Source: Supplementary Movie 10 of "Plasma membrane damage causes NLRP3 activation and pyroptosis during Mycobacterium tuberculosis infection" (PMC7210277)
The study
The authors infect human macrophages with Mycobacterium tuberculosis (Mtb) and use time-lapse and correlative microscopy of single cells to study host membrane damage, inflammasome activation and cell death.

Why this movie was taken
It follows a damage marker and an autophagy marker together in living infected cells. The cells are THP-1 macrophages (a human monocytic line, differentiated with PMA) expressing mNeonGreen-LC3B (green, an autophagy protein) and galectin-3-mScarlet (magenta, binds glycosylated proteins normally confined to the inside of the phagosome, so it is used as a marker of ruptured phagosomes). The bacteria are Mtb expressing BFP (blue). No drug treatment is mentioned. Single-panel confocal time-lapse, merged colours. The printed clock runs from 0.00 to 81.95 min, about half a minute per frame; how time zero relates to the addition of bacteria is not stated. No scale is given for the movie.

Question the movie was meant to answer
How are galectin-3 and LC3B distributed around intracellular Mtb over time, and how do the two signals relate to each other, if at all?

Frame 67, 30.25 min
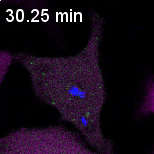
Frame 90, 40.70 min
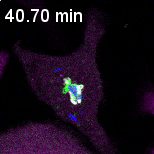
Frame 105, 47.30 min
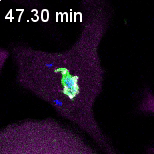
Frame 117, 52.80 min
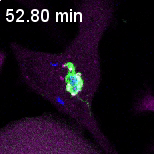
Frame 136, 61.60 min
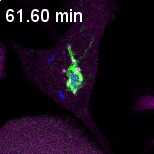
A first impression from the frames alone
One ruptured compartment drains the diffuse LC3B pool of the whole cell. Frames: the cytoplasm loses its diffuse LC3B signal as the compartment brightens; the earlier notes put it near 55% of the pre-rupture level at 40.70 min and about a quarter by 52.80 min, while the neighbour keeps its signal and diffuse galectin-3 changes little. The neighbour argues against bleaching. Inference: LC3B supply may become limiting, so a second damaged phagosome or basal autophagy in the same cell could be under-served. Display scaling can exaggerate the loss, and low reporter expression may make it easier to see.

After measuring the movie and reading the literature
One damaged compartment soaks up a cell's LC3B
In the one cell filmed, when a clump of tuberculosis bacteria burst its compartment, about two thirds to three quarters of the tagged autophagy protein LC3B spread through the cell disappeared from the imaged slice within about 20 minutes as the same protein piled up on that compartment, while one neighbouring cell kept its signal.

What cannot be settled comes first. This is one rupture in one cell in the paper's only LC3B movie. No second phagosome ruptures in it, so whether LC3B becomes limiting is untested; nor is there a lipidation-dead control, a volume or raw data.

What is seen is clear. Galectin-3 covers the large Mtb clump by 32.5 min and LC3B builds up soon after. The diffuse LC3B of the cell then fades, from 21.2 grey units to 11.9 at 40.7 min and 5.1 at 52.8 min, or 56% and 24%. The first reader's numbers hold. A possible display offset would make the last figure about 35%. The neighbour, under the same scan, stays at 19-23, and galectin-3 in the same cytosol falls only to 82%, so bleaching and thinning are not the main cause. All parts of the imaged cytosol dim. Two other bacterial sites in the cell stay without galectin-3 and without LC3B.

Loss and gain share onset (34.5 and 33.7 min) and time constant (7.2 and 7.8 min). With shared trends removed they still covary, r about -0.8, though not frame to frame (-0.25). Transfer of the reporter is therefore by far the best explanation. The books do not balance exactly: gain exceeds loss by 1.0-1.3 times, or 1.3-2.9 times after correcting for thinning, and total green stays mostly within its own earlier swings. Clipping, a single plane and material from outside it can explain this. After 58 min total green falls and the cytosol does not refill.

Evidence on limitation points both ways. One small galectin-3 spot is nearly LC3-free around 48-55 min and gains modest LC3 from about 56 min, but it does gain it, it holds no bacterium, and new LC3 tubules form at the same time.

In related movies, ALG-2 with the same tag shows no diffuse loss in the one cell measured, while diffuse galectin-3 does fall, from 55 to 38, at a rupture in Movie 9. A drop at rupture is thus not unique to LC3B.

Fig. 4f shows this cell without comment on the cytosol, and Fig. 4g plots compartment signal only; Supplementary Fig. 4 concerns acidification. Starved HeLa cells were already reported to lose diffuse EGFP-LC3 over hours. What is left as new is speed and a single damaged compartment as the sink. The authors' 280 events could show whether cytosolic LC3B predicts labelling of a second rupture.

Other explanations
Photobleaching: 0.02; 1 of 1 neighbour flat under the same scan (8).
Thinning, focus or shape as main cause: 0.05; Gal-3 in the same mask falls to 82%, so it can account for up to about a fifth of the loss (8, 37).
Display scaling: about 0.5 that it exaggerates the loss modestly (35% left, not 24%); it cannot create it, because the neighbour at the same grey level is unchanged (8, 15).
LC3B degradation or quenching as cause of the 34-53 min loss: 0.04, since green accumulates on the compartment at the same pace (8); plausible for the fall after 58 min.
Low or trace reporter: open. If the reporter mixes with endogenous LC3B the fraction lost still reports the pool; not measured.
General effect of any mNeonGreen fusion: disfavoured by 1 of 1 ALG-2 cell (Movie 14), which gained about 37,000 units locally with diffuse signal at 59-67 throughout (23); that gain is smaller, relative to its diffuse pool, than LC3B's here.
Rupture-linked drop not specific to LC3B: partly true. In Movie 9 median diffuse Gal-3 falls from 55 to 38 as Gal-3 accumulates and does not recover when the compartment fades (23, 30). The first reader's 'Gal-3 changes little' holds for Movie 10 (18% loss), not as a rule.

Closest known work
Nearest: PMC2843706 (opened, 25). Starved HeLa cells with EGFP-LC3: autophagosome signal rises with 'decreased diffuse fluorescence' at 5 h, and mass action is proposed to drain the nuclear pool. Same principle. Left as new: one damaged, bacteria-holding compartment doing this in about 20 min, in one cell.
PMC7710011 (opened by keyword, 24): Mtb in iPSC macrophages; Gal-8 about 15 min before LC3B, LC3B tubulovesicular structures, LC3B+ Gal8- tubules; no cytosolic depletion in the passages read.
PMC11939036 (opened by keyword, 19): Ca2+ leakage drives multimembrane LC3 structures around Mtb in THP-1; no depletion in the passages read.
PMC5438358 (opened by keyword, 34): Plasmodium tubovesicular network traps host LC3; about clearing the vacuole membrane, not exhausting the cytosol.
PMC10561555 (opened by keyword, 35): lysosome damage and direct ATG8 conjugation; no match for pool or depletion terms.
PMC8567314 (opened by keyword, 32): ATG4D and LC3 recycling; no pool competition.
Seen only as search hits: PMC9082624, PMC10476172, PMC8122138.

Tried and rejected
Rejected as main cause: bleaching, thinning, local masking (4, 8, 37). Weakened by my own checks: strict mass balance (ratio 1.0-1.3 raw, 1.3-2.9 corrected), the claim that total green rises, and the raw r = -0.99, all replaced by more cautious figures (37). Puncta counting is near its detection floor (15). The delay of the Gal-3 satellite is not claimed, because its track before frame 119 is uncertain (23, 30). Eight literature searches, limited to openly licensed titles and abstracts, found no direct report of LC3 pool exhaustion at a damaged phagosome.

